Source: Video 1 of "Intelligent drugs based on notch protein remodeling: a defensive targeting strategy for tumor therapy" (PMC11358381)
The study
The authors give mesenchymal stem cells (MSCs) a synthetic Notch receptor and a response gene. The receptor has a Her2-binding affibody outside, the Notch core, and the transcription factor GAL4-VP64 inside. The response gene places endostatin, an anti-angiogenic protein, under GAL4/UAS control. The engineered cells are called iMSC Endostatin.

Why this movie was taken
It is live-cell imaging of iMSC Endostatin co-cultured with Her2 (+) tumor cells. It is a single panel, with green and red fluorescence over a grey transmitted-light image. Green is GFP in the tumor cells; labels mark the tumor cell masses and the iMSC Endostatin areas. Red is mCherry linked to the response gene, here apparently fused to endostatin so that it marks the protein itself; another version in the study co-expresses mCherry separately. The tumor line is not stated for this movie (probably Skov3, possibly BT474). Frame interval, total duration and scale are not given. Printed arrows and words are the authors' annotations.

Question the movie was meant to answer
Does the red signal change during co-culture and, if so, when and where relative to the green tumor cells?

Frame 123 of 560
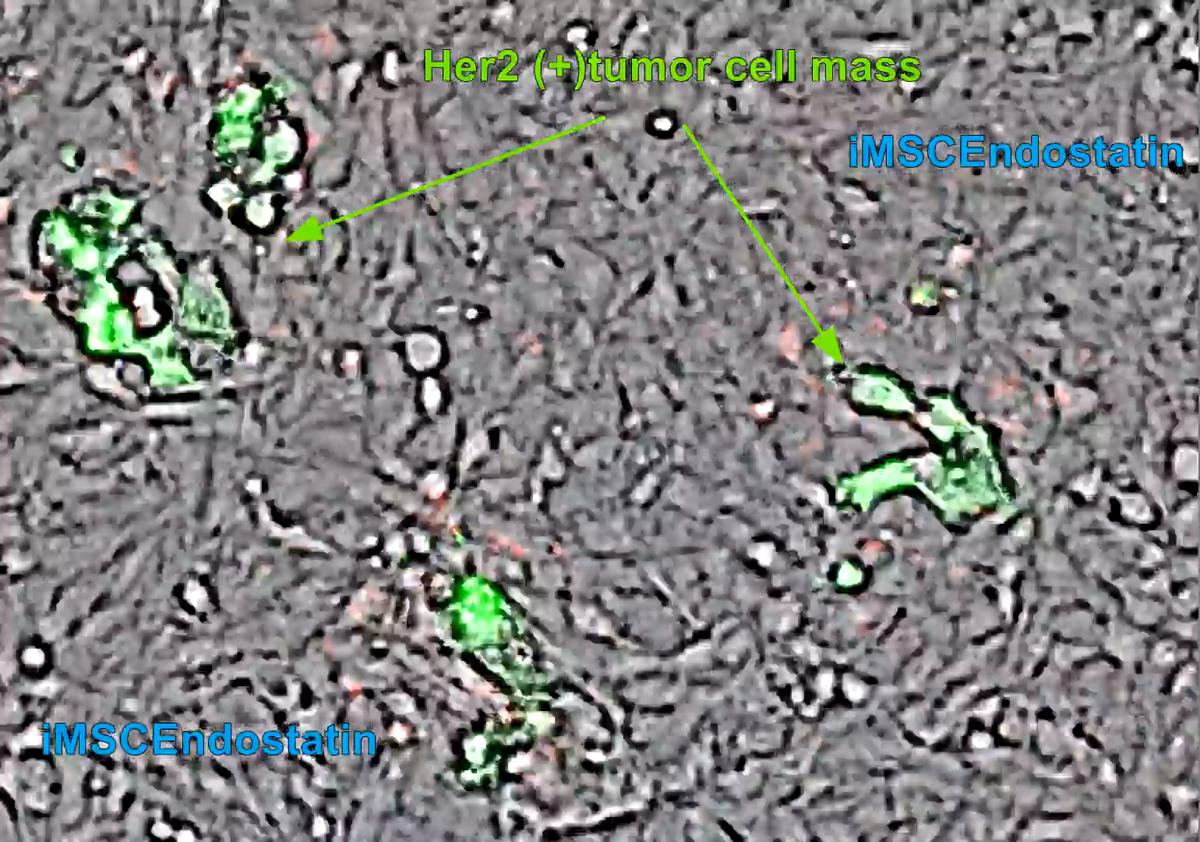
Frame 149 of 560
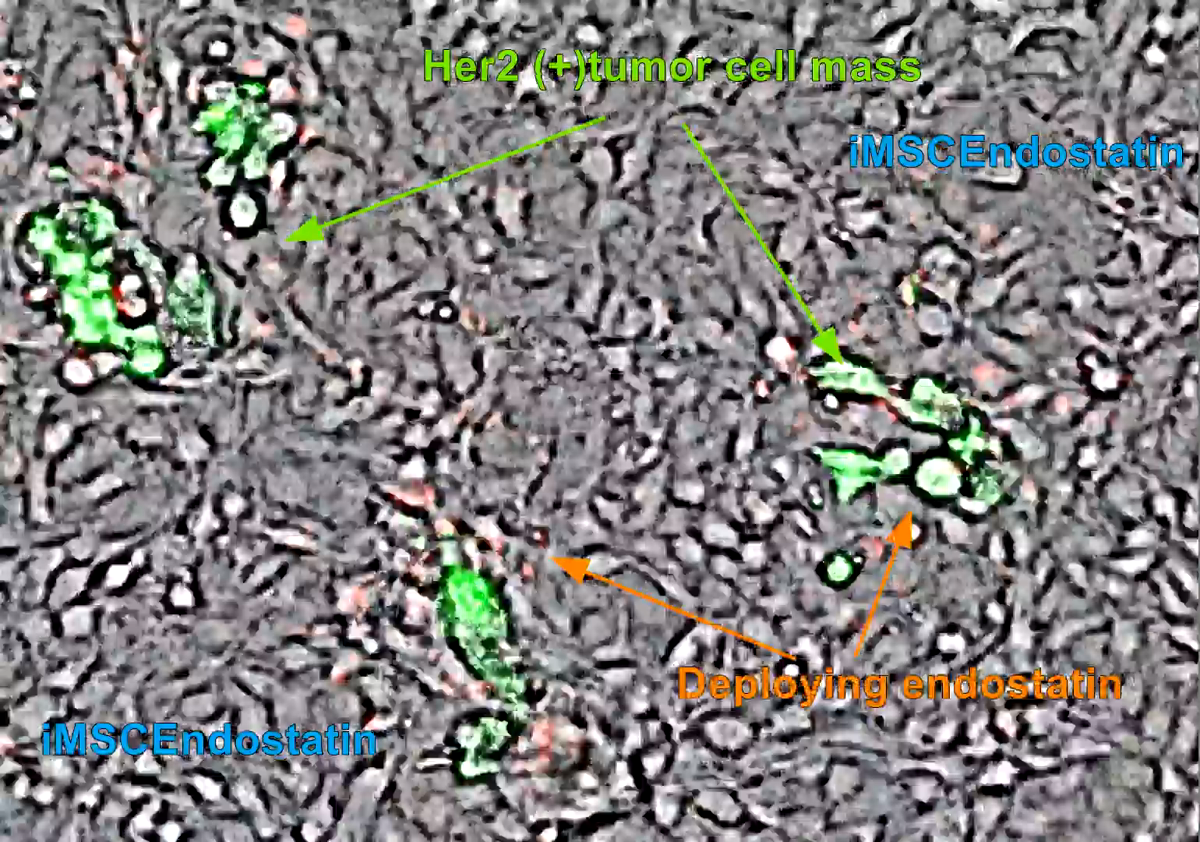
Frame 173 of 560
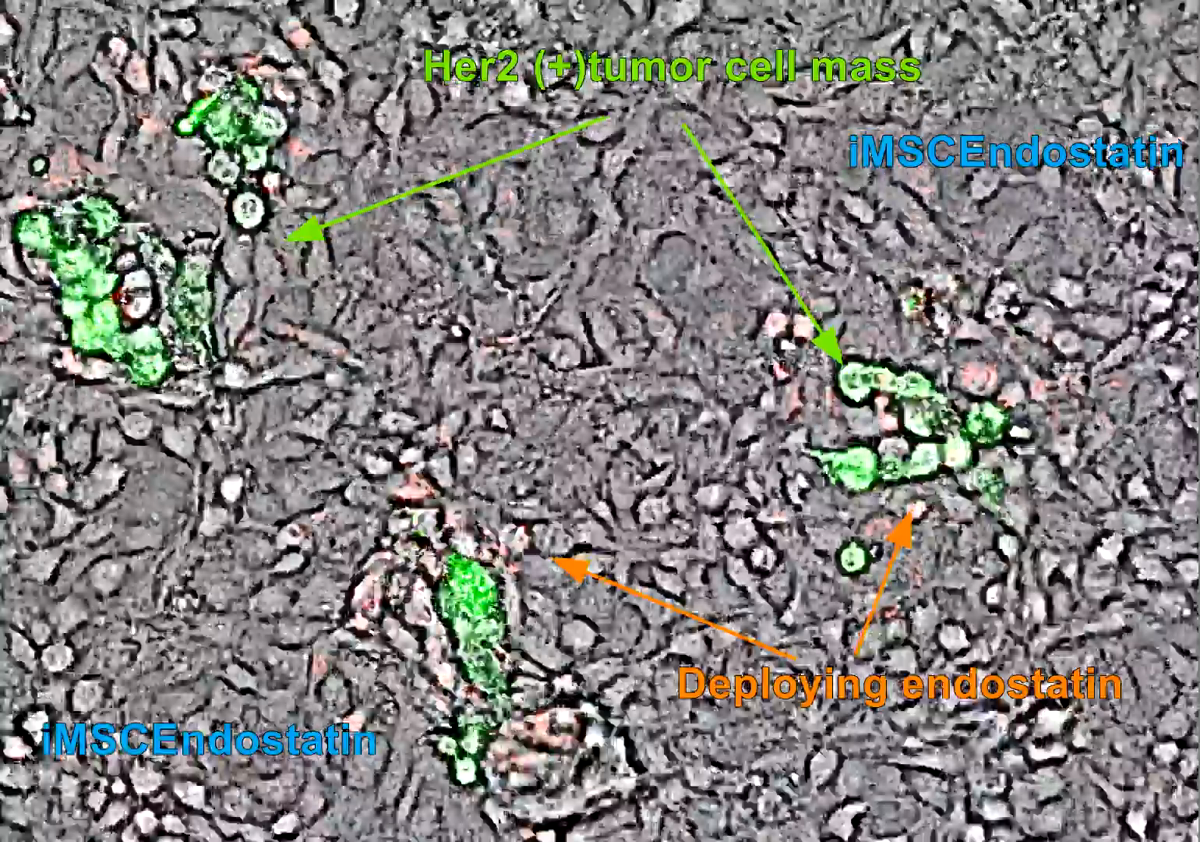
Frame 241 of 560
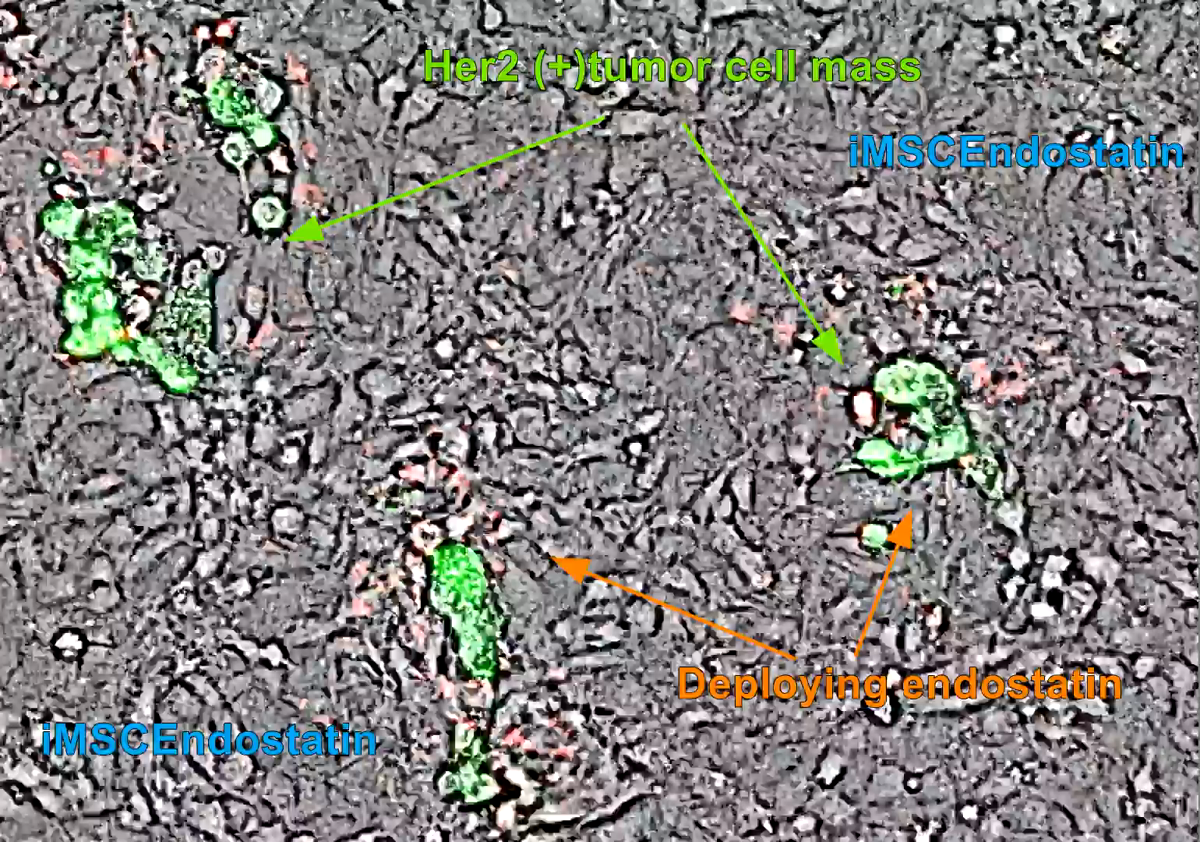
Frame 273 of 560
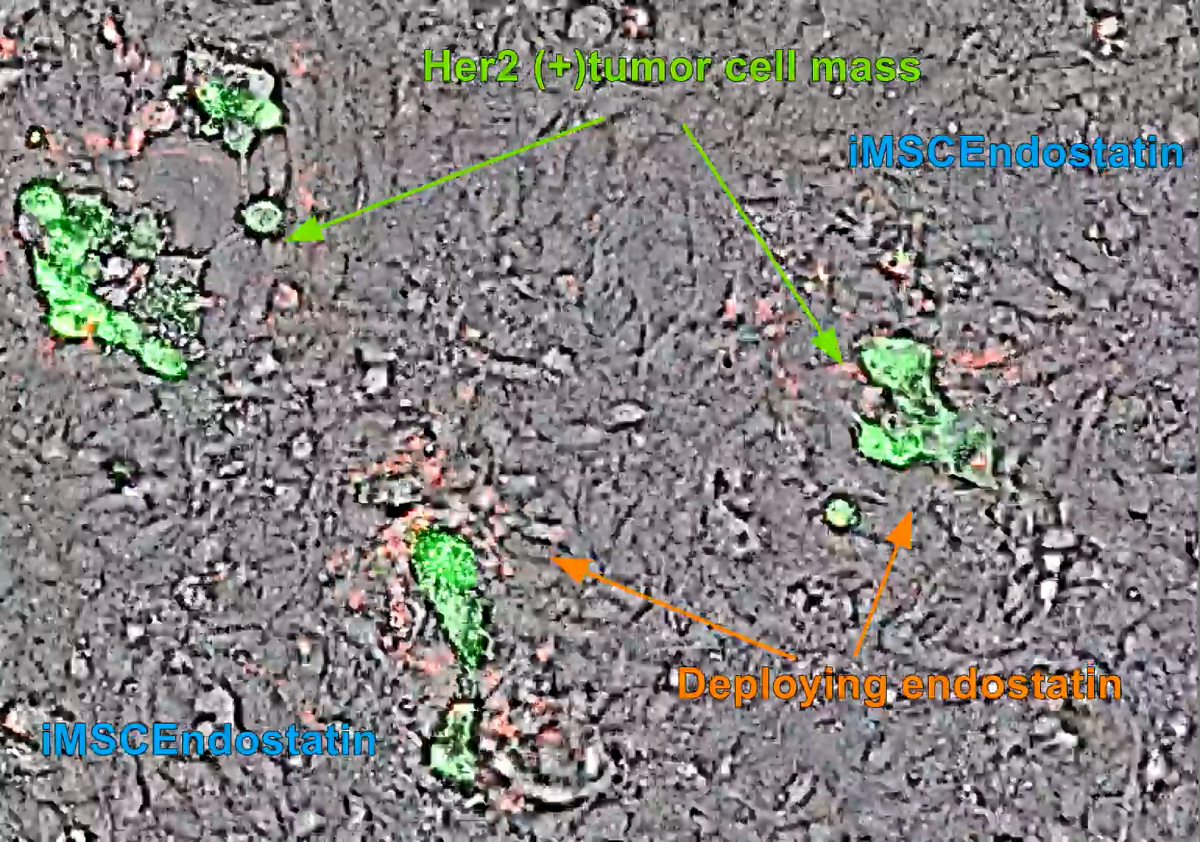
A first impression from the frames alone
Enclosed cell shrinks and disappears while an mCherry focus stays within the GFP-positive band: possible uptake of a responding stem cell. Seen: a refractile, GFP-negative cell sits in the island's interior from early frames. mCherry appears on its side touching tumor (clear at frames 149-188), then becomes a small focus overlapping GFP (about frames 204-345) while the enclosed cell becomes smaller and indistinct. The focus later fades. Established knowledge: breast cancer cells have been reported to engulf MSCs in co-culture. Inference: the trapped cell may be a stem cell that switched on its response and was wholly or partly engulfed, which would deliver payload directly into tumor cells and also remove responders. An overlying process, debris, an enclosed dying tumor cell or autofluorescence remain possible; the tumor line is not stated.

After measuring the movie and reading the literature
Red spot crosses tumor band, probably not swallowed
In one event in one movie, a red spot that seemed to be swallowed by tumor cells instead moved across the tumor band and appeared on its far side, as if one switched-on stem cell, or part of one, had passed under, over or between the tumor cells.

What cannot be tested comes first: this is one event in one projected movie, with no z-stack, no stem-cell label and no companion movie. The result therefore corrects a reading and does not establish a mechanism.

The first reader saw a refractile, GFP-negative cell enclosed in the left tumor island, mCherry at its tumor-facing side, then a red focus within the green band while the cell vanished, and proposed uptake of a responding stem cell.

The beginning is confirmed. Among about 67 distinct images, red is first clear between the enclosed cell and the band at frames 130-147, is strong at 155-164, and overlaps GFP at 214-280. Green bleed-through and frame encoding do not explain it.

The later part is not as described. The brightest red moves from the inner edge (155-255) to mid-band (264-272), close to the outer edge (280) and then to or beyond it (289-314). Depth follows image order with a Spearman of 0.95 in the 19 images that I first chose and 0.90 in the wider 30. Inner red falls to zero while outer red rises, and a ring-shaped, GFP-negative red body lies just outside at 355-372. The enclosed cell loses its round outline, but GFP-negative bodies remain inside to about 297-314.

Several measurements go against a simple crossing. At 322 the brightest peak is again mid-band, and a weaker residue remains to about 347. Red was already at the outer edge before the crossing. Tracking lost the focus once and made large steps. In control windows, two showed no trend and no deep red (0 of 30 images each), but the bottom mass tip gave -0.67 because separate red bodies alternate as the brightest, so a trend alone cannot prove one object. The stepwise peak positions at 264-297 are the better evidence.

I prefer passage of one responder, or part of one, under, over or between tumor cells (about 60%), with two responders the main rival (22%). Uptake with retention (8%) and uptake with release (6%) remain possible. The authors' confocal side view shows red beneath green domes, so overlap alone is weak evidence of uptake.

The paper shows stills of this field only as activation and deployment and does not discuss enclosure, uptake or crossing. The nearest paper opened, PMC5101832, already shows cell-in-cell structures with MSCs and release of the inner cell, with proof of internalisation that is absent here. The interest is low.

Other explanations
1. Two or more responders: the inner one fades while an outer one slides under the edge. About 22%. For: outer-edge red from frames 205-255; large steps; the bottom-tip control shows that switching between bodies can give a trend. Against: stepwise peak positions 264-297, and the streak at 264.
2. Uptake of a responder or fragment and retention of the payload (engulfment, entosis, trogocytosis). About 8%. For: overlap at 214-280, peak back in band at 322, residue to 347. Against: most bright red appears outside the band by 289-305; no vacuole is resolved; projection only.
3. Uptake followed by release on the far side, or transit inside a tumor cell. About 6%. Fits the path; needs z-stacks.
4. Debris, dying tumor cell or autofluorescence. About 3%. For: refractile rounded object. Against: red is absent to frame 80 in the left mass and rises together with other responders.
5. Bleed-through or codec artefact. Below 1%.

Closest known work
PMC5101832 (opened; nearest): MSCs with embryonic stem cells fuse or form cell-in-cell structures, and the inner cell can be released, divide or be degraded. Same: MSC co-culture time-lapse in which an inner cell can be released. Differs: the MSC is the host there, partners are not tumor cells, and internalisation was shown by membrane staining and confocal.
PMC6412741 (opened by word search): breast cancer cells fuse with MSCs into double-fluorescent hybrids; it cites Bartosh et al. 2016, PNAS, for cancer cells cannibalising MSCs, which supports the first reader's background statement second-hand (I did not open Bartosh). Differs: fusion hybrids, versus a passing overlap here.
PMC5815277 (abstract only): quantum dots from loaded MSCs are taken up by breast cancer cells. Different cargo.
PMC3610684 (abstract only): immune cells entering tumor cells. Different cell type.
PMC5979535 (searched): no match for cannibal or engulf.
Left as new: only this single crossing of a tumor band by a red synNotch-reporter signal, with the mechanism untested.

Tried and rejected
Area of the enclosed cell by brightness threshold: jumped between objects. Red-over-green fraction in the right and bottom masses: contaminated by the coloured annotations, not used. Greedy tracking with global drift correction: lost the focus at frame 214 and registration jittered, so band coordinates were used. Correlation alone as proof of one moving object: rejected after the bottom-tip control gave -0.67. The 'lower tail' control is not independent, because its window catches the same focus at frames 230-239 (Spearman 0.58, 4 of 30 deep). Bleed-through and codec artefact: rejected. Searches on MSC cannibalism, entosis, trogocytosis, emperipolesis, crawling beneath colonies and synNotch MSCs gave no closer paper.

